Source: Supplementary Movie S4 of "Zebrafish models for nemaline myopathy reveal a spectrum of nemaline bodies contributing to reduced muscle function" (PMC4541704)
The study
Nemaline myopathy is a congenital muscle disease with muscle weakness and rod-shaped (nemaline) bodies in muscle fibres. The authors make zebrafish that overexpress or lack muscle proteins linked to it, including skeletal muscle α-actin (ACTA1), and film the muscle in living fish.

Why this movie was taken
It follows the high-expressing line carrying normal human ACTA1 fused to eGFP, Tg(ACTA1wildtype-eGFP)high, for comparison with fish expressing the disease mutant ACTA1 D286G-eGFP. Green is the tagged actin; there is no other marker. Single panel: a zoomed-in lateral view of muscle, anterior to the left. Filming starts at 54 hours post-fertilization. Each frame is a maximum projection of a confocal image series, 30 min apart; the printed clock runs from 0 to 990 min over 34 frames. Playback is 7 frames per second. No scale bar is visible in the first and last frames. Myosepta are the boundaries where muscle fibres attach.

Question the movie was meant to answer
How is the tagged normal actin distributed in the muscle, and does its distribution or form change over time?

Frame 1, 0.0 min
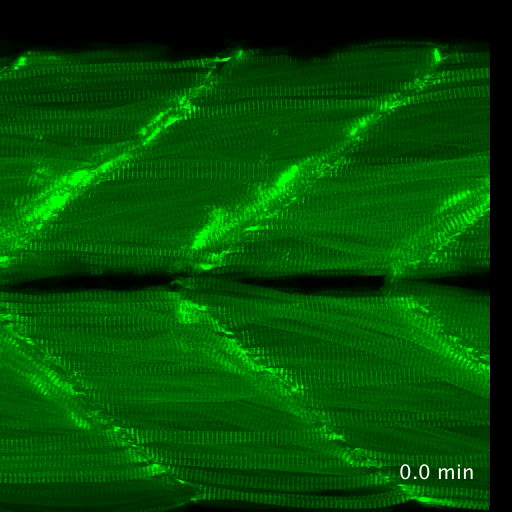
Skeletal muscle fibres fill the trunk myotomes of this living fish, each running roughly head to tail between two myosepta and pulling on them when it contracts. The myosepta form chevrons pointing toward the head, and a dark gap at the horizontal midline, probably the horizontal myoseptum, separates dorsal from ventral muscle. Within each fibre, α-actin polymerizes into thin filaments anchored at Z-discs, and myosin pulls on them to shorten the sarcomere. Here the fibres carry extra human ACTA1-eGFP, normal in sequence, so the movie tests whether abundance and tagging alone disturb where actin goes, as a comparison for D286G.

At 54 hpf the fibres have already built ordered sarcomeres containing the tagged actin, since fine, regular cross-striations run along most of them. Much more ACTA1-eGFP sits at the fibre ends, along nearly every myoseptum. Some of this end pool is itself striated, as in the close-up, so at least part is in myofibrils. The brightest patches look solid, but they reach the display's maximum, which would hide bands; excess, unincorporated actin is only one possibility. Fibre ends have long been proposed as the place where growing fibres add sarcomeres, although in growing insect flight muscle sarcomeres divide instead of being added only at the ends (PMC12239948). Projecting slanted, overlapping ends also adds some brightness. I see no clear isolated rods within the fibres. Whether the end pool persists or disperses is the question ahead.

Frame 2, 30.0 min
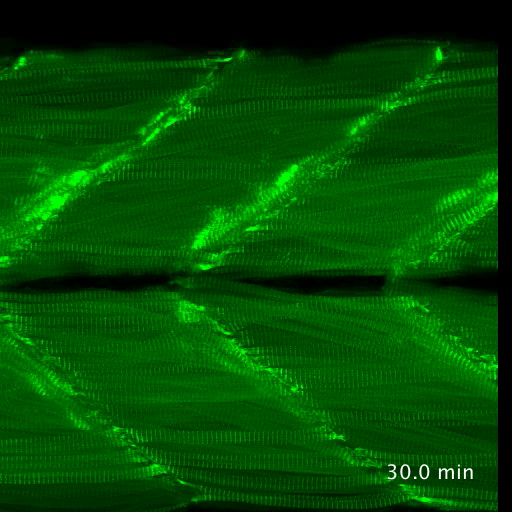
The fibres keep their tagged actin essentially where it was: over 30 minutes, the ACTA1-eGFP pools at the fibre ends neither disperse nor spread, and the same patches can be matched along each myoseptum. The striations along the fibres also persist at the same spacing, so the sarcomeres remain ordered, and no rods or new aggregates appear. The whole field is slightly dimmer, fibre interiors and ends alike, which points to imaging rather than actin leaving one pool. The end pool is therefore stable over half an hour, though individual actin molecules could still be exchanging within it unseen.

Both bright patches beside the most posterior dorsal myoseptum are cross-banded, as they were at the start, so this end actin is already built into myofibrils. The brightest patches along the more anterior dorsal myosepta still reach the display's maximum, so they could hold either unincorporated actin or dense, overlapping myofibrils.

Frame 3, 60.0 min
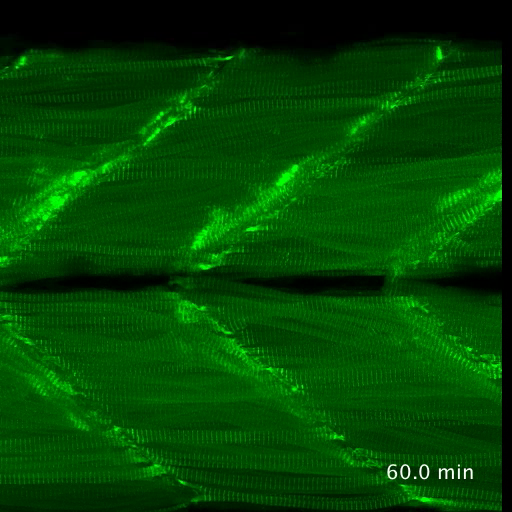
The fibres hold their tagged actin in the same two places for a second half hour: in the striated sarcomeres along their length and in the richer pools at their ends. The ACTA1-eGFP patches keep their positions along each myoseptum, and no rods or new aggregates appear in the fibre interiors. With the myosepta and fibres also holding their alignment, there is no sign that the extra actin is pulling fibres off their attachments.

The two patches beside the most posterior dorsal myoseptum stay cross-banded, supporting the view that this actin is built into myofibrils rather than lying as loose excess. The whole field is now about an eighth dimmer than at the start, and most end patches fade in step with the fibre interiors, so this is bleaching or an imaging change rather than dispersal of end actin. The brightest anterior dorsal patches look grainier mainly because fewer of them now exceed the display's maximum. They remain candidates for unincorporated actin, and an hour is probably too short to judge whether the fibres will clear them.

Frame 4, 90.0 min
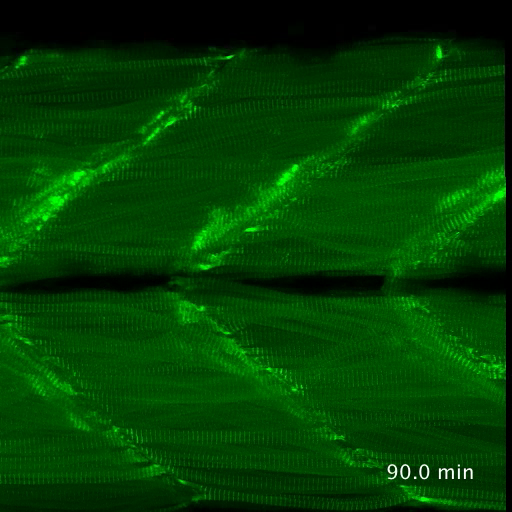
The muscle fibres keep their tagged actin in place for another half hour, so the split between striated sarcomeres and richer end pools has now held for 90 minutes. Beside the most posterior dorsal myoseptum, the same two ACTA1-eGFP patches keep their cross-bands, and the fine striations in the neighbouring fibres stay aligned with unchanged spacing. These fibres are therefore neither losing sarcomere order nor visibly held at a different length, and their myoseptal attachments look intact.

The anterior dorsal patches also keep their positions and outlines. The dimming has continued, to about a fifth below the start, but fibre interiors and end pools share it and the ends keep the same brightness relative to the fibres. That pattern fits bleaching or an imaging change, not dispersal from the end pool. Any exchange between this pool and the sarcomeres is probably balanced, or too slow to show here. No rods or new aggregates appear in the fibre interiors.

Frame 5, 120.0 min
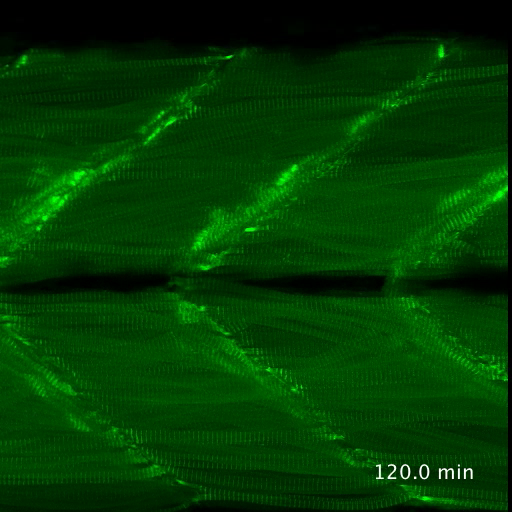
The muscle fibres again leave their tagged actin where it was, so the sarcomere and end pools have now been stable for two hours. The ACTA1-eGFP patches keep their places along each myoseptum, and the striations in the fibre interiors stay aligned, with no rods or new aggregates. The whole field has now dimmed by about a quarter since the start, ends and interiors together, which bleaching or focus could cause, so it is not evidence of actin turnover.

The ventral fibre ends at the most posterior myoseptum also keep clear cross-bands, as their dorsal counterparts do. Ordered actin at fibre ends is therefore not confined to one or two dorsal patches. The bands in several end patches lie tilted relative to those of neighbouring fibres, probably because these myofibrils meet the slanted myoseptum at a different angle or depth. The end patch nearest the midline on the middle dorsal myoseptum, no longer bright enough to hide its structure, also shows bands. The brightest anterior patches remain unresolved: they could be excess actin, or myofibrils packed and overlapping too tightly for their bands to show.

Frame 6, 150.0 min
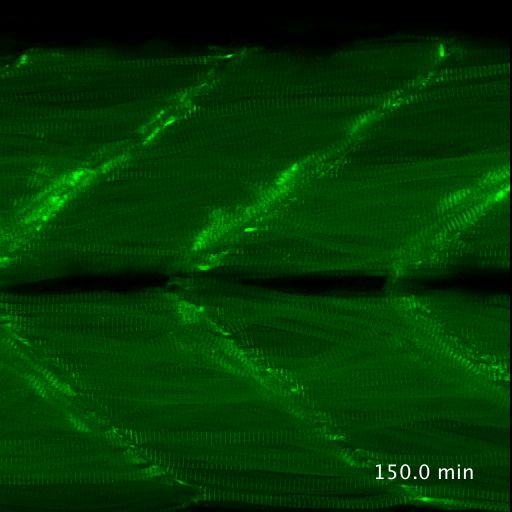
The muscle fibres still hold their tagged actin in the same two pools, now for two and a half hours. ACTA1-eGFP keeps its pattern along each myoseptum, and around the most posterior one the banded end patches and neighbouring striations match those of 30 minutes ago. The field is now about three-tenths dimmer than at the start, in fibre interiors and most end patches alike. With no matching gain elsewhere, this does not show actin moving between pools; bleaching or focus could explain it.

One structure deserves a separate mention. Just posterior to the middle dorsal myoseptum, a short, compact, unbanded streak of ACTA1-eGFP lies along the fibre axis, set slightly apart from the main end pool, and is unchanged in form from the last frame. It has stayed near its first brightness while the field around it faded, so it now stands out; part of this is because it began at the display's maximum. It could be a small actin aggregate or a dense myofibril tip seen edge-on. Because it neither grows nor multiplies here, it is not evidence of spreading rod formation.

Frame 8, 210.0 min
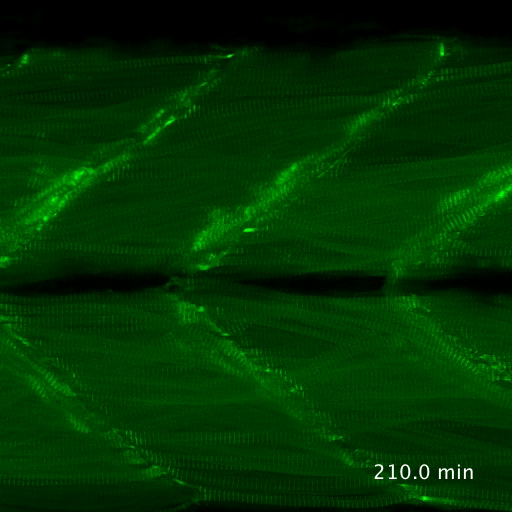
The muscle fibres begin to show a new actin form at the middle dorsal myoseptum: over this hour a thin, curved line of ACTA1-eGFP becomes visible just dorsal to the compact streak, within a part of the end pool that had shown only bands. It is faint but present at successive time points, so it is not a flicker. It could be actin gathering at one fibre's tip or the rim of a fibre end coming into view.

The overall dimming is slowing, at about a third below the start. Most end patches, including the anterior ones, have faded in step with the fibre interiors, and their solid look has gone largely because they no longer reach the display's maximum. Only the upper bright patch on the middle dorsal myoseptum has lost slightly more than the fibres around it, a hint that actin there is being redistributed or has shifted in depth. Fibre interiors show no matching gain. Beside the most posterior myoseptum, the banded ends and neighbouring striations remain ordered, without sarcomere breakdown or new rods.

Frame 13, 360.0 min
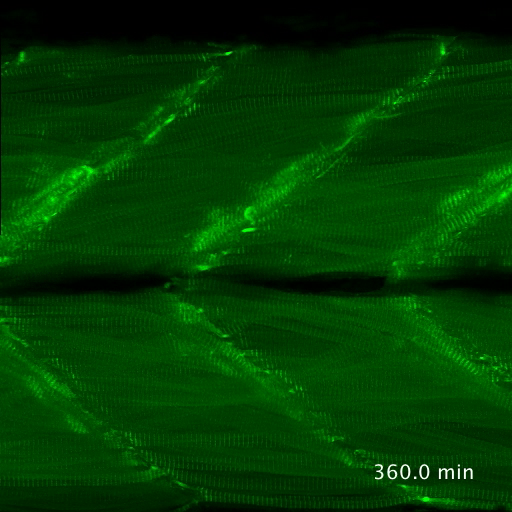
The fibres still hold most of their tagged actin in ordered sarcomeres and rich end pools, but unbanded actin is now building up at fibre ends. At the middle dorsal myoseptum, just dorsal to the compact streak, the faint arc of ACTA1-eGFP has gradually become a bright, smooth, hook-shaped structure. Its gradual build-up and persistence argue against flicker, while its curved, unbanded form does not look like a sarcomere. It could be actin collecting at one fibre's tip, or a fibre end bending or rounding up; without a membrane marker I cannot separate these. Further dorsally, thin smooth lines have sharpened along the same boundary. This is not the only site: a bright curved bar has formed at the dorsal end of the anterior patch, and a compact spot at the base of the most posterior dorsal myoseptum.

The field stopped fading near 240 minutes and has partly recovered, so the earlier dimming was not simply irreversible bleaching; focus, imaging or new protein could contribute. The upper middle patch has still lost ground against the fibres, and the middle pool shows clear cross-bands, so much of it is probably myofibrillar. The fibre interiors keep their striations without clear rods, so the rearrangement is confined to fibre ends.

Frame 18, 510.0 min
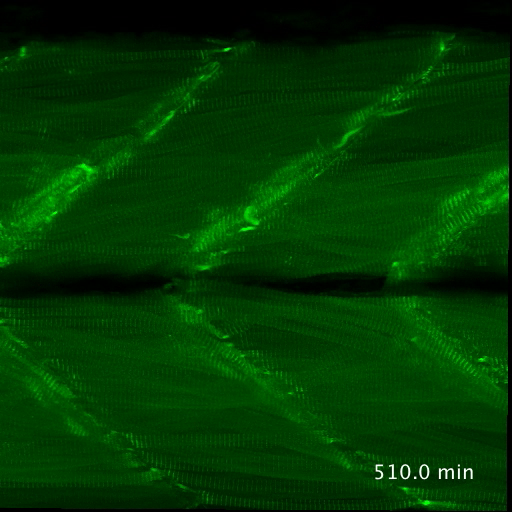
Fibre ends along all three dorsal myosepta are reshaping their actin slowly, while the sarcomeres stay put. At the middle one, the hook of ACTA1-eGFP has enlarged into a thicker, open curve, and the compact streak beside it has lengthened and bent slightly, so it is not behaving like a rigid rod. Further dorsally, a thin line has thickened over successive time points into a smooth, wavy band, and a tapered extension nearby now reaches further posteriorly. A fine, curved strand has also appeared just anterior to the base of this myoseptum, growing from a faint spot to about three sarcomeres long. At the anterior myoseptum the curved bar has brightened and gained a thin loop, and a separate smooth streak lies nearer the midline; the spot at the base of the most posterior one has also grown.

So many changes, each building gradually, make a focus shift alone unlikely. Probably actin is being remodelled in fibre tips, or the tips themselves are extending or bending; slack, buckled actin bundles are another possibility. Around the most posterior myoseptum the banded ends and fibre striations persist, with no clear rods in the interiors, so the remodelling belongs to fibre ends rather than to general sarcomere breakdown.

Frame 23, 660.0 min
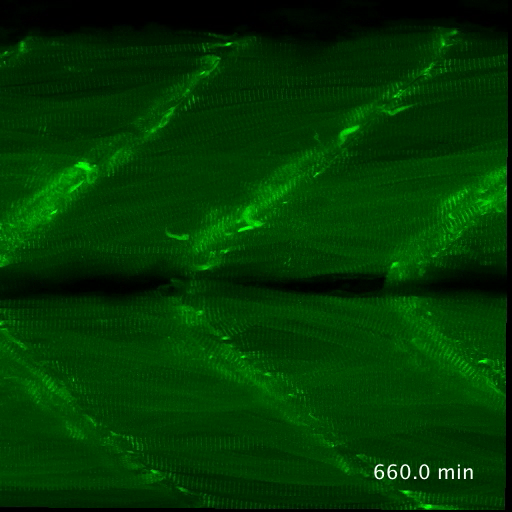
The muscle fibres keep reshaping unbanded actin structures along the dorsal myosepta, and at the middle one these look like flexible bundles being folded and compacted. The wavy ACTA1-eGFP band has shortened and thickened step by step. Its summed signal above the surrounding fibres has also risen by well over half, so actin is probably being added as well as gathered, although tilting into view could raise the projected signal. The tapered extension dorsal to it has bent from a smooth line into a kinked V, and the hook has lost its open curve to become an angular form against the neighbouring streak. Kinking and shortening weaken my earlier idea that fibre tips were extending; slack bundles, no longer held straight by tension, now seem likelier, but this remains a guess.

Growth is clearest in the curved strand anterior to the base of this myoseptum, which has about doubled in length, to roughly six sarcomeres, while thickening and brightening. Small smooth pieces now show among the banded ends at the most posterior dorsal myoseptum, the spot at its base is larger, and the anterior myoseptum carries a bright bent body. Fibre interiors remain striated, without clear rods.

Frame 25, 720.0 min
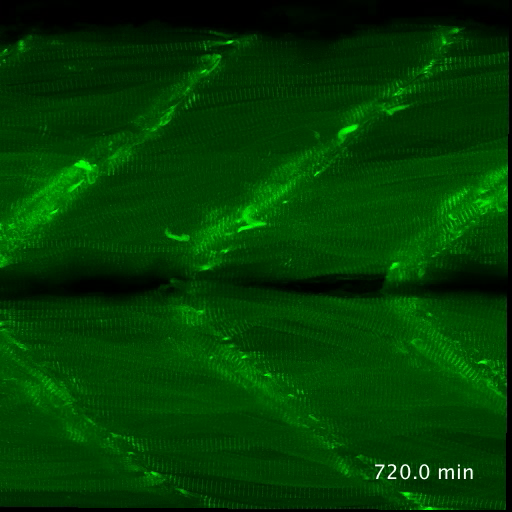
The muscle fibres go on compacting the unbanded actin beside the middle dorsal myoseptum. The wavy ACTA1-eGFP band is now a short, plump, bright body, and the two arms of the kinked V dorsal to it have closed into a more compact wedge with a tapered posterior tip. Two neighbouring structures folding inward together fits slack actin bundles collapsing, perhaps crosslinked or pulled by myosin, better than growing fibre tips. The plump body still gains signal relative to the fibres, so some actin may be joining it, though the projection cannot rule out a change of tilt.

The curved strand anterior to the base of this myoseptum is still growing: it lengthens slightly, thickens, and gains nearly half again in summed signal within the hour. A pure fold of a fixed amount of actin would not readily do this, so added actin is likely there. The hook and streak stay in contact as an angular body. At the most posterior dorsal myoseptum, a small smooth piece sits among fibre ends that keep sharp cross-bands. Sarcomeres therefore persist right next to compacting actin, and fibre interiors still show no clear rods.

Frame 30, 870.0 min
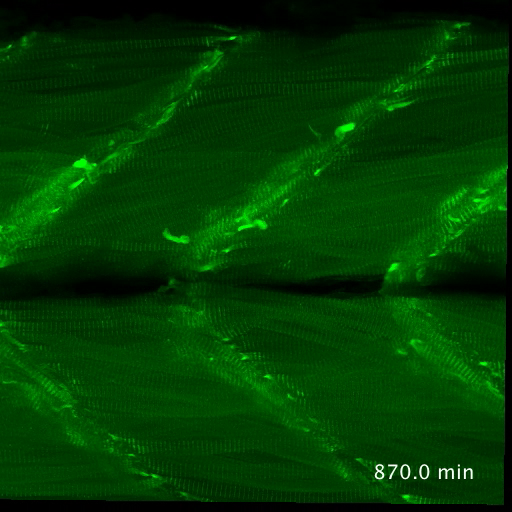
The muscle fibres have slowed the compaction of the plump ACTA1-eGFP body on the middle dorsal myoseptum, which shortens only slightly over 150 minutes, so it may be reaching a dense form that is not quickly cleared. The wedge dorsal to it has not settled: a thin second arm now lies separately above a thicker lower arm that ends in a rounded knob. Nearer the midline, the former hook and streak lose their sharp angle to become a thicker bent body with a rounded posterior end. The strand anterior to the base keeps thickening.

Just anterior to the plump body, a faint wisp gradually becomes a longer, fine, tapered strand. Lengthening without thickening fits added actin or a bundle unfolding, so collapse alone may not explain every structure. At the most posterior dorsal myoseptum, smooth pieces are more numerous and brighter among still-banded fibre ends, and the body at its base enlarges. Bright bodies also grow at ventral fibre ends, and a smooth strand shows at the anterior ventral myoseptum, strengthening the case that this is not one local injury. Fibre interiors keep their striations, without clear rods, so ordered sarcomeres coexist with abnormal-looking actin at the attachments.

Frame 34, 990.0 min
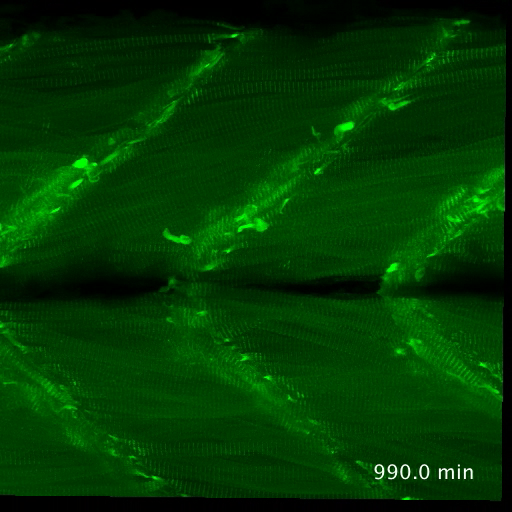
The muscle fibres are still remodelling unbanded actin at their ends as the movie closes. Just anterior to the plump body, the fine ACTA1-eGFP strand that had lengthened now shortens, thickens and kinks over successive time points, repeating the earlier folding of the wavy band. Thin strands may therefore extend first and then collapse, perhaps as tension is lost or crosslinking gathers the filaments, though tension was not measured. The plump body barely changes, while the wedge keeps two separate arms. Nearer the midline, the rounded end of the former hook and streak swells into a globular knob, and the bodies at the anterior myoseptum and at the base of the most posterior one are large and bright, so globular actin masses now mark all three dorsal myosepta.

Over 16.5 hours, tagged normal actin stays mainly in ordered sarcomeres and enriched fibre ends, while smooth, bendable structures build up into aggregate-like bodies at dorsal and ventral myosepta. Fibre interiors remain striated, at unchanged spacing and without clear rods. High wild-type expression may contribute to these structures, but this movie alone cannot establish the cause.

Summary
Skeletal muscle fibres span each myotome and pull on the myosepta. Their force comes from myosin acting on α-actin filaments in sarcomeres. At 0 min (54 hpf), ACTA1-eGFP already marks ordered striations along the fibres and is enriched at their ends, where some of it is also banded. This arrangement held for about 150 min, while the whole field dimmed evenly by about a third (to 210–240 min) before partly recovering, probably an imaging effect for the most part.

A thin arc appeared at the middle dorsal myoseptum by 210 min. By 360 min it was a smooth, unbanded hook, and compact structures had also started at the anterior and most posterior dorsal myosepta. A wavy band, a tapered extension and a curved strand followed by 510 min. Several bent and thickened by 660–720 min, and the band and strand gained signal. By 990 min (about 70.5 hpf), globular bodies and strands lay at all three dorsal myosepta and at ventral ones. Fibre interiors stayed striated, without clear rods. Actin aggregation, with folding of slack bundles, could explain the end structures, but the mechanism is not proven.

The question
Tagged normal actin lies mainly in ordered sarcomeres, with a richer pool at fibre ends along the myosepta (0 and 90 min). The sarcomeric pattern and its spacing persist throughout. The end pool changes form: discrete, smooth, bendable structures appear (210–360 min), grow and reshape (660 min), and become compact, globular and widespread by 990 min. The movie's own legend calls them globular aggregates forming at the myosepta. In the companion D286G-eGFP movie from the same age, straight rods also lie within fibres; here none is clear.

The movie answers clearly where the actin is and that its form changes over time, but only partly what the changing material is. In other work, actin-knockdown zebrafish form aggregates at the myosepta that contain α-actinin (PMC5821405); whether these do is untested here. Without α-actinin labelling or electron microscopy, I cannot say whether they are nemaline bodies, other aggregates or altered myofibrils. Nor does this movie alone separate effects of expression level, tag and normal growth.

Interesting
1. Some end structures lengthen, then kink and thicken; the strand anterior to the plump body does this between about 720 and 990 min. Flexible bundles may lose tension and collapse. The shape change is clear, the mechanism a guess. Membrane and α-actinin markers, with contraction or myosin blocked, would test it.

2. The curved strand anterior to the base of the middle myoseptum keeps growing from about 510 min to near the end, more than doubling in length and gaining signal as it thickens. Actin is probably being added to it, but its source is unknown: most broad end patches faded only with the field, and just the upper middle patch lost more, so transfer from patches is a low-confidence idea. Photoconverting tagged actin in a patch would show where it goes; FRAP would compare turnover.

3. The dorsal muscle edge moves steadily away from the horizontal midline, by about four to five sarcomere lengths in all, and ventral landmarks shift ventrally, while sarcomere spacing stays the same. The myotome may be deepening as end actin remodels, so changing load could contribute. I am fairly sure of the dorsal shift, less of growth, since rotation could mimic it. Three-dimensional measurements in low-expressing and non-transgenic siblings, using a membrane marker, would test this.

